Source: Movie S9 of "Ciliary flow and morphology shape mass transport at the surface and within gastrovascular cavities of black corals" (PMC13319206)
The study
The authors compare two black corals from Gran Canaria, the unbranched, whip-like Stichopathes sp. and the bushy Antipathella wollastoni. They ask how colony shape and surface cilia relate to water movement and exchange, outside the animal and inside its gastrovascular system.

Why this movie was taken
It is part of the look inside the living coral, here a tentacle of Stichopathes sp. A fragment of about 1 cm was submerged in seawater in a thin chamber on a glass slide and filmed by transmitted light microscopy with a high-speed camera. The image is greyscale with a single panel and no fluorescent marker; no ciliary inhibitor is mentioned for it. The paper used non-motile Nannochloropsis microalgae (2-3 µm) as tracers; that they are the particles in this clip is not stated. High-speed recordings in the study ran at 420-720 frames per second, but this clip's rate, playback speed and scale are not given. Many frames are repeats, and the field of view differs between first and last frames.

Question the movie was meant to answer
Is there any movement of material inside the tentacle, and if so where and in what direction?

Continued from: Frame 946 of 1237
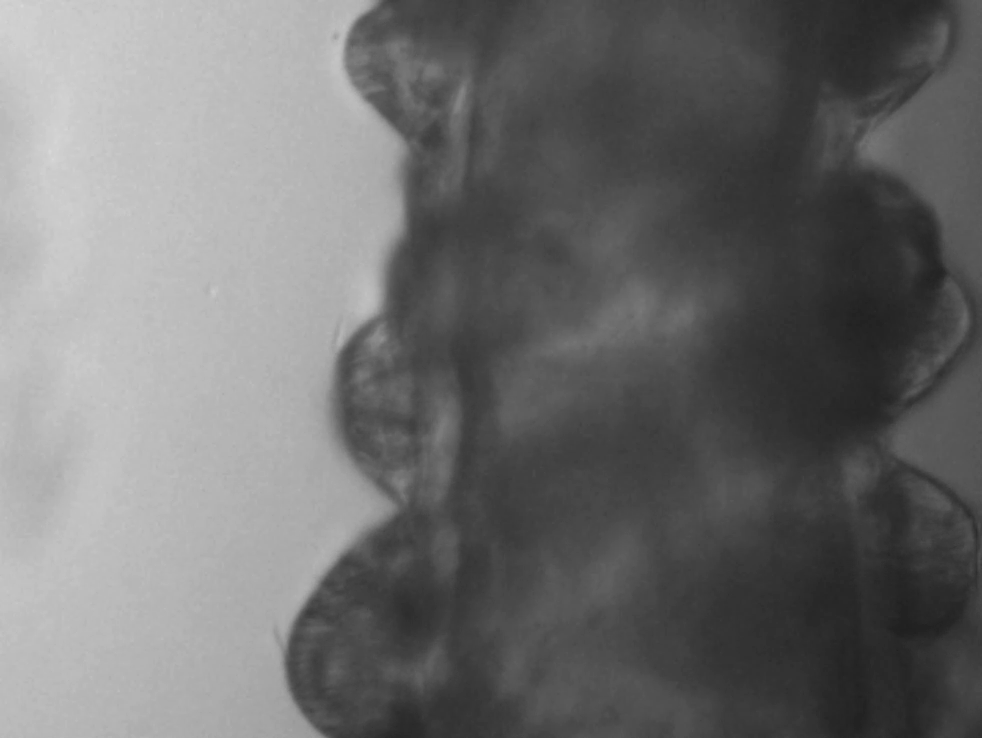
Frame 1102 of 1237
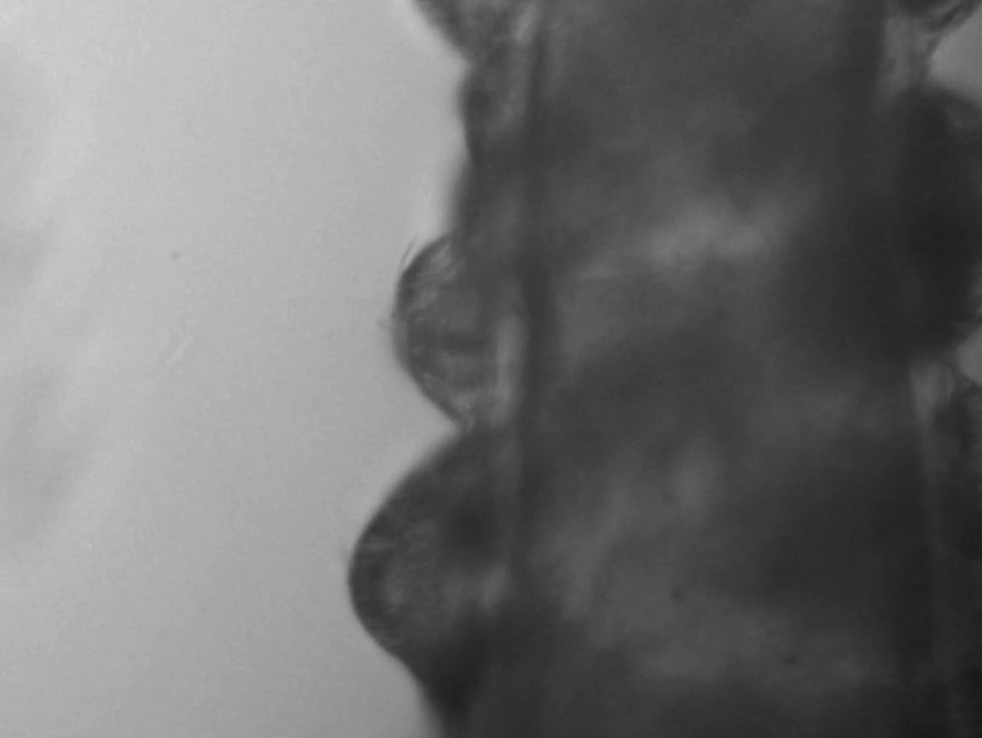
The lumen keeps circulating while the tentacle is moved. Bodies still run along the middle toward the dark-wart end, past the pale band and then beside the large striated wart, which stays in view throughout.

Return movement is now clear at several places. Beside the large wart, a small body climbs along the nearer inner band away from the dark pair. A larger, blurred body starts near the level of the large wart, farther from that flank, and travels back over much of the visible length to the level of the pale band. It is slower than the forward stream and out of focus, so this return probably lies at another depth. The opposing streams therefore occupy different lanes of one cavity, as a blind-ended tentacle would require.

Mid-interval the tentacle reverses and shifts away from the dark-wart end, also moving sideways, then slows. Specks outside quicken in the same direction at the same time, so the movement is at least partly shared with the surrounding water or preparation. Its calibre and wart spacing hold, so it was displaced rather than squeezed. Gastrodermal cilia remain the likely, unresolved driver.

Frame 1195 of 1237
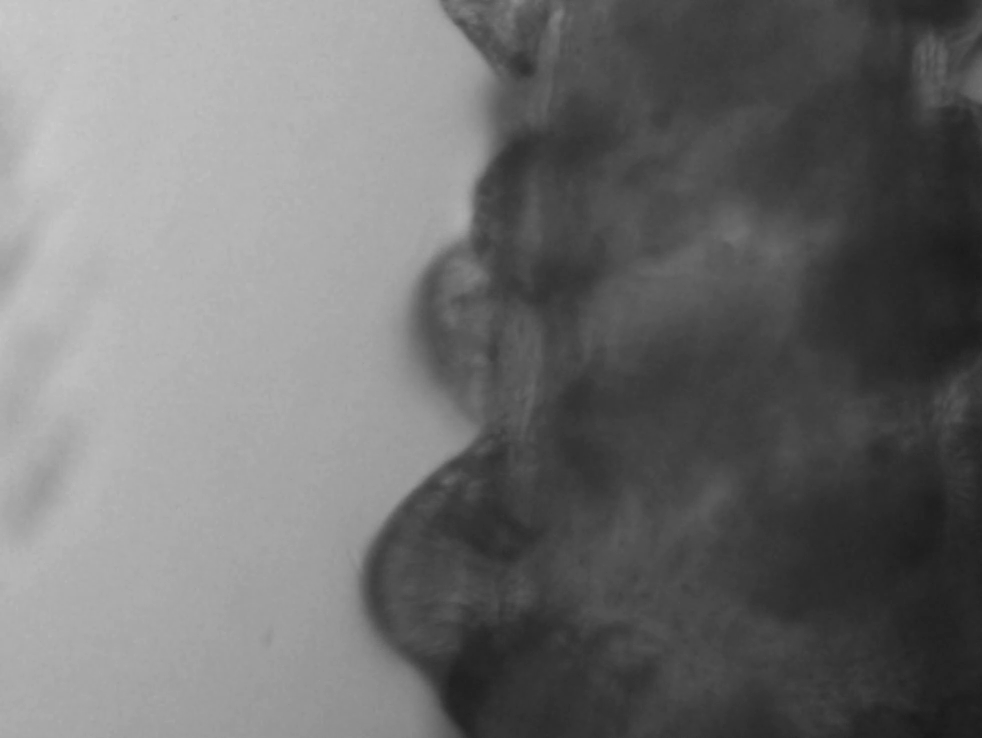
The midline stream still runs toward the dark-wart end. Bodies cross the pale band, and others beside the large striated wart, including a close pair, advance the same way while the wall is nearly still. Beside the nearer inner band, level with the large wart, a small ring-like body meanwhile slips back, away from the dark pair, as larger bodies pass it going forward. Forward and return lanes therefore persist side by side.

By the end few bodies are distinct, but this probably reflects a change of focus or slight roll rather than clearing. The small wart and its hairs blur, a dark overlapping wart sharpens, and the dark inner band gives way to fine lengthwise streaks, possibly longitudinal muscle or mesogleal fibres. Texture over the core suggests that the plane now lies nearer the wall, where tissue detail masks small bodies.

The tentacle shifts slightly sideways without squeezing, so gastrodermal cilia remain the likeliest driver, still unseen.

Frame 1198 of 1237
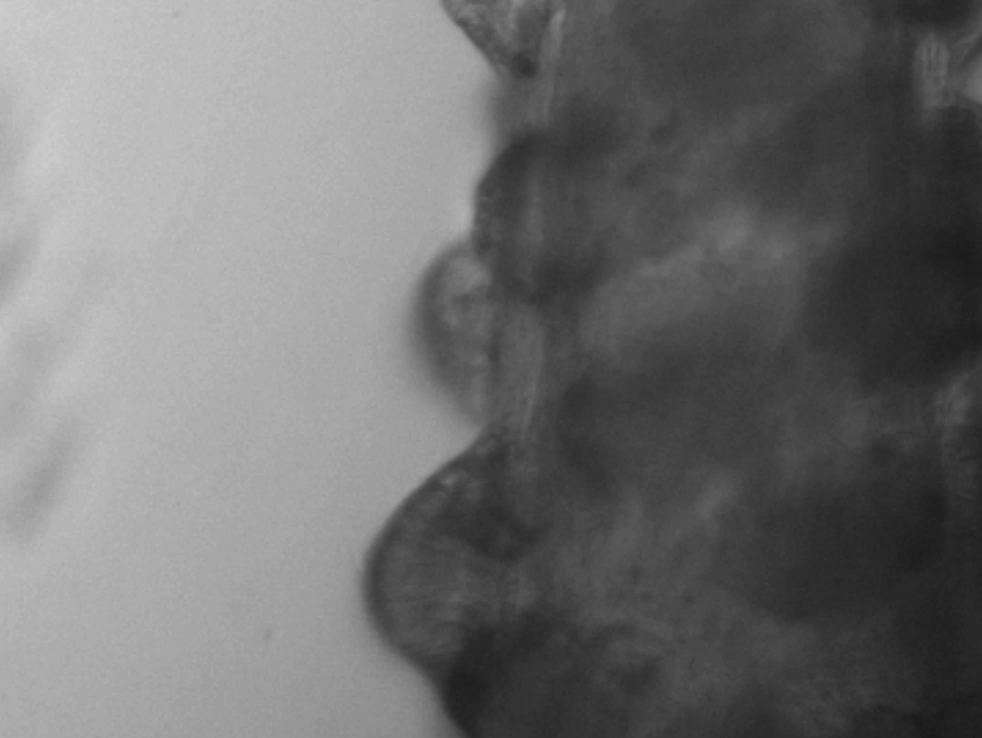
The lumen shows no real change over this very brief step of three frames. The small dark bodies beside the overlapping dark wart, in the pale band and level with the large wart are present at both ends of it. The image is merely grainier at the second, which makes them stand out, so they have not just reappeared.

The walls hold their position, and the small wart stays equally blurred, so the focal plane is still near the wall and fine tissue texture still competes with the suspended bodies. A dark clump beside the overlapping wart may have edged toward the pale band, but the step is too short to establish transport. The speck outside hardly shifts, as expected at its usual slow pace.

The step therefore neither strengthens nor weakens the picture of a midline stream with slower return beside the walls. It does confirm that the tube is not being squeezed at this moment.

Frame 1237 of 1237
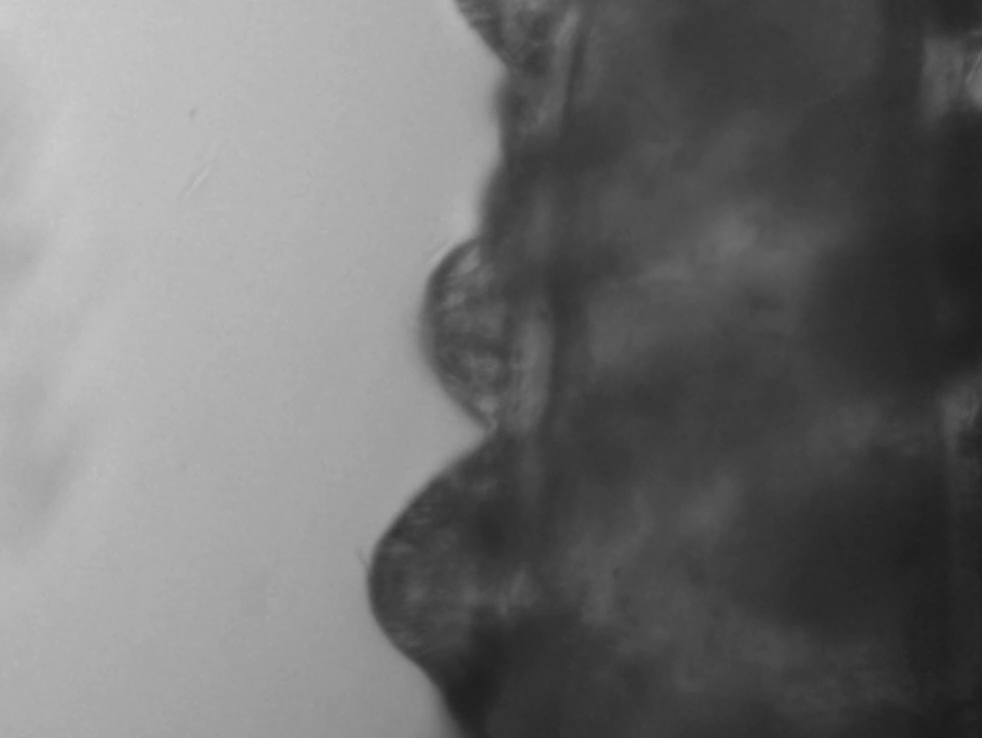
The lumen ends the movie with both directions of transport in view. A dark clump beside the overlapping dark wart advances steadily toward the pale band, and so toward the large striated wart, the same direction the midline bodies have taken throughout, while the wall barely moves. Another dark body in the band creeps the same way. Nearer the flank, level with the small wart, a ring-like body slips the other way at a much slower pace, and it can be followed step by step.

The short steps make these matches firm. A fast stream along the middle and a slower return beside the gastrodermis would let a blind-ended tentacle exchange fluid with the gastric cavity without any net flow. Beating gastrodermal cilia are the likely driver, still unseen.

Specks outside continue their slow, steady drift away from the dark-wart end, and the tube does not squeeze. The small wart sharpens and the large wart's hair reappears as the dark overlapping wart blurs, so the focal plane has moved deeper again and bodies lost by the end may simply lie out of focus.

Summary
The *Stichopathes* tentacle is a wart-covered tube whose lumen carries a persistent two-way circulation. The frames carry no clock, so times are frame numbers. From the opening frames to the last, loose rounded bodies stream along the middle of the lumen, past the small wart and the large striated wart, toward the pair of dark warts. Most cover the distance between the small and large warts in roughly 35 to 90 frames. Other bodies move the opposite way, more slowly, beside the inner bands or at another depth. Some turn from one lane into the other: near 76–118, 520–553 and 883–928 bodies leave the stream and go back along the near flank, and at 642–684 a ring-like body does the reverse.

The tentacle moves away from the dark pair up to about 310, drifts slowly toward it from about 400 to 1025 with a brief reversal near 700, then is shifted back by 1075, tilting about 8° overall. The stream keeps its direction through all of this. The same large wart stays in view throughout. Calibre changes by less than about 1.5% and wart spacing by less than about 5%, so squeezing of the visible wall does not drive the flow. Gastrodermal cilia are the likeliest driver, though never resolved.

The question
Yes: material moves inside the tentacle, within the lumen between the dark longitudinal bands, and in both directions. The dominant visible stream runs lengthwise along the middle, from the small wart's level past the large wart toward the dark pair. It shows in every interval long enough to judge (1195–1198 is too short), and clearly exceeds the wall's own drift. The return is slower and less often in focus, seen mainly along the nearer inner band, more weakly near the far one, and once as a blurred body around 955–1050. Base and tip are unidentified, so I cannot say which lane runs inward. The movie neither shows cilia beating nor gives a scale or a clock for an absolute speed.

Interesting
1. Opposed lanes sit side by side in one tube and exchange bodies. In a tentacle closed at its tip, steady inflow must be matched by outflow; in the zebrafish central canal, one-sided motile cilia and a closed geometry likewise give two-way flow (PMC6989091). In a stony coral's tentacles, flagella line the inner layer facing the lumen (PMC7430897), so a similar drive is plausible here. Confidence is high in the two directions, moderate in the ciliary cause. Tracking tracers at several focal depths, with and without a ciliary inhibitor, would test it.

2. Hair-like processes project from at least three warts: the overlapping dark wart in frame 1 and again near 742, the large wart from about 636, and the small wart from about 850. They could be sensory cilia, cnidocil cones or discharged threads. I am confident they are there, but not of their identity. Electron microscopy and tubulin staining would distinguish them.

3. Outside specks drift lengthwise on both sides of the tentacle, away from the dark-wart end, opposite to the midline stream, whenever they can be followed. Epidermal cilia could drive a surface current, but chamber flow is equally plausible. Confidence is high in the drift, low in its cause. Compare specks near and far from the tentacle, with and without a ciliary inhibitor, and in a chamber without tissue.

